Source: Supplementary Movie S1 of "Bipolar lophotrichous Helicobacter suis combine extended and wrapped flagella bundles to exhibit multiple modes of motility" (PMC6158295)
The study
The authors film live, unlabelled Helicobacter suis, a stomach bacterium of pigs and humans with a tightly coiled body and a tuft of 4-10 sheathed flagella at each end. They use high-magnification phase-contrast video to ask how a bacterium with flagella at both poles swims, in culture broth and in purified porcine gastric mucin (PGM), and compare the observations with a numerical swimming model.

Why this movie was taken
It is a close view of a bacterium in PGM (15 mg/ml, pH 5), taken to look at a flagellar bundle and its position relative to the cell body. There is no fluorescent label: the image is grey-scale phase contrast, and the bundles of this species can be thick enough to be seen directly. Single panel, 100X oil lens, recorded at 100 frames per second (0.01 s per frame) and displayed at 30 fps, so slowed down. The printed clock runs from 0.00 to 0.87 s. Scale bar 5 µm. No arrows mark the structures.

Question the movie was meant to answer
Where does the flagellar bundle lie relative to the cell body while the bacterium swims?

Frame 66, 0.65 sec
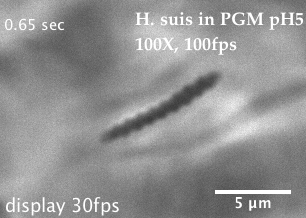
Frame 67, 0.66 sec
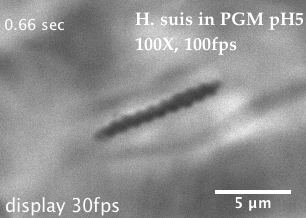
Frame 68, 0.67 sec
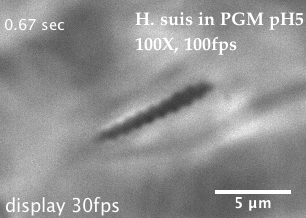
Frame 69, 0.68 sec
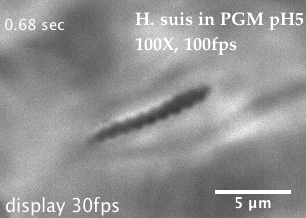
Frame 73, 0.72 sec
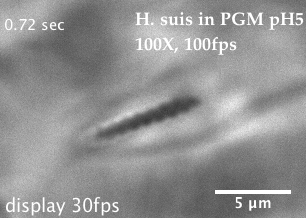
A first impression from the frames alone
A detached dark spot appears behind the trailing pole one frame after the kick that opens the swim. Seen: no spot is evident behind the upper pole before 0.66 s. The axis jumps 6 to 7 degrees at 0.66 s, and at 0.67 s a small dark spot lies about 1.2 µm behind the pole. It then changes shape and follows the advancing pole faintly. Established: polar flagellar bundles can switch between extended and wrapped states, and a rotating bundle crossing the focal plane can look like a detached spot. Inference: the trailing bundle may have become extended, or started rotating as a formed bundle, within about 10 ms, and this change may have started the swim. The movie would then catch a change of bundle state, beyond the static bundle position it was taken to show. Alternatives are a bundle that was always there and only tipped into focus as the body wobbled, or stirred debris.

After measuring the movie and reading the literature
Tail flagella appear as a stalled bacterium departs
As one stomach bacterium that had been sitting still in mucus starts to turn and swim away, its rear bundle of flagella suddenly becomes visible as a dark dot about 1.5 micrometres behind it; a second bacterium filmed by the same authors shows a similar appearance at one end, in two of its four restarts.

What cannot be settled comes first. Movie S1 holds one start by one unlabelled cell in two dimensions, so a bundle that unfolds and a bundle that only comes into focus cannot be told apart there.

The dot is real. A Helicobacter suis cell sits almost still in gastric mucin for about 0.6 s. Against a background taken after it has left, spot strength behind the rear pole stays weak through frames 41-66, jumps in frame 68 and persists as dot or streak through frame 71. It lies 1.54 µm from the pole. Its first position clears within four frames, and when resolved later it is still 1.4-1.7 µm from the advancing pole, so it is not debris fixed in the mucin. Planted test spots 15 grey levels deep were found in 26 of 26 stalled frames. After frame 71 it is weak and in some frames unresolved.

Its identity is ordinary. S2 shows the same dot, captioned as an inactive extended bundle, Fig 1 labels such marks E, and S4 shows it by eye. None is evident by eye in the wrapped-wrapped movie S5, but my numerical control failed there.

The proposed order fails. The axis begins to turn and the coiled body begins to roll from about frames 61-63, before the dot. The dot accompanies the start; it is not shown to cause it.

Movie S3, a second cell at 343 fps, gives mixed help. At the right pole, 2 of 2 stops show no extended bundle (median scores -3.1, -2.8), and the runs that follow show a strong one (-10.3, -9.5); a curved filament emerges over about 20-30 ms. Departure begins slightly before it is clear. At the left pole, 0 of 2 restarts shows an emerging bundle. The paper says only one bundle of that cell is visible, which fits, but it also shows that a bundle can be present and unseen. I therefore put a change of bundle state in S1 at about 52% and a focus change at about 40%.

The paper reports extended and wrapped states and transitions averaging 131 ms, says the background of S3 allowed only extended-to-wrapped to be seen, and uses S1 only to show wrapping. Figs 1-4 show no start from a stall. Unwrapping into a run or reversal is published for P. putida and C. jejuni, and wrap-pause-push is modelled. What remains is a small new example of a known event. Labelled bundles filmed at 500 fps or more through starts would decide it.

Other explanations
1. Bundle already extended but out of focus or masked, brought into view by the 7° swing and start of rotation: about 40%. For: leading end later defocuses, so the cell tilts; motion precedes the dot; 0 of 2 left-pole restarts in S3 shows that a bundle can stay invisible. Against: not visible in f41-66, and filament emergence in 2 of 2 right-pole restarts in S3.
2. Bundle extended but splayed, becoming dense only as rotation bundles it: not separable from either account. For: pauses with bundle disassembly in P. putida. Against: a resting H. suis bundle is a crisp dot in S2.
3. Debris: about 4%. Lab-fixed debris is refuted; dragged debris is unlikely.
4. Phase halo or background exposed by the departing body: about 2%. The pixels are darker than before and after.
5. Compression, splice or noise: about 1%. No repeated frames; seen in consecutive frames.

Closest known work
Nearest: PMC6158295 (opened; source): same bundle appearance, extended/wrapped running, transitions in general. Left as new: this start in S1, and filament emergence at two right-pole restarts in S3.
PMC5711944 (opened in passages; P. putida): wrapped-to-pushing transition starting at the proximal end with a change in bundle rotation, and pauses with bundle disassembly. Same kind of event; one tuft, labelled, other species.
PMC7332011 (opened in passages; C. jejuni): leading filament wraps, lagging extended; on reversal one unfurls and the other wraps. Same bipolar logic; single labelled filaments.
PMC9021275 (opened in passages): model of wrapping, pause, then push; wrapping may help a trapped cell escape. Simulation, one flagellum.
PMC10058440 (opened in passages): review; Helicobacter stuck in acid mucin with rotating flagella; no start event in the passages read.
PMC10673263 (abstract only): H. pylori cannot swim in mucin gel although flagella rotate.

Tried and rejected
Claim that the bundle change starts the swim: rejected as unsupported; motion precedes the dot in S1 and precedes clear emergence in both positive S3 restarts. Stall-frame background: contaminated by the departing body and would hide a stationary bundle; replaced by a late background. Cell-frame minimum without masking the body, and search close to the tip: body edge dominated. Wobble spectrum: too short and near aliasing. Numerical spot score in S5: invalid, large negative values in most frames (pole medians -21 and -38), probably from body segmentation and mucus edges; only a by-eye check remains. S4 score over the whole movie was also unhelpful (medians -4 to -5, extremes from other objects), although its first 24 frames show the dot by eye and mostly score -5 to -12.

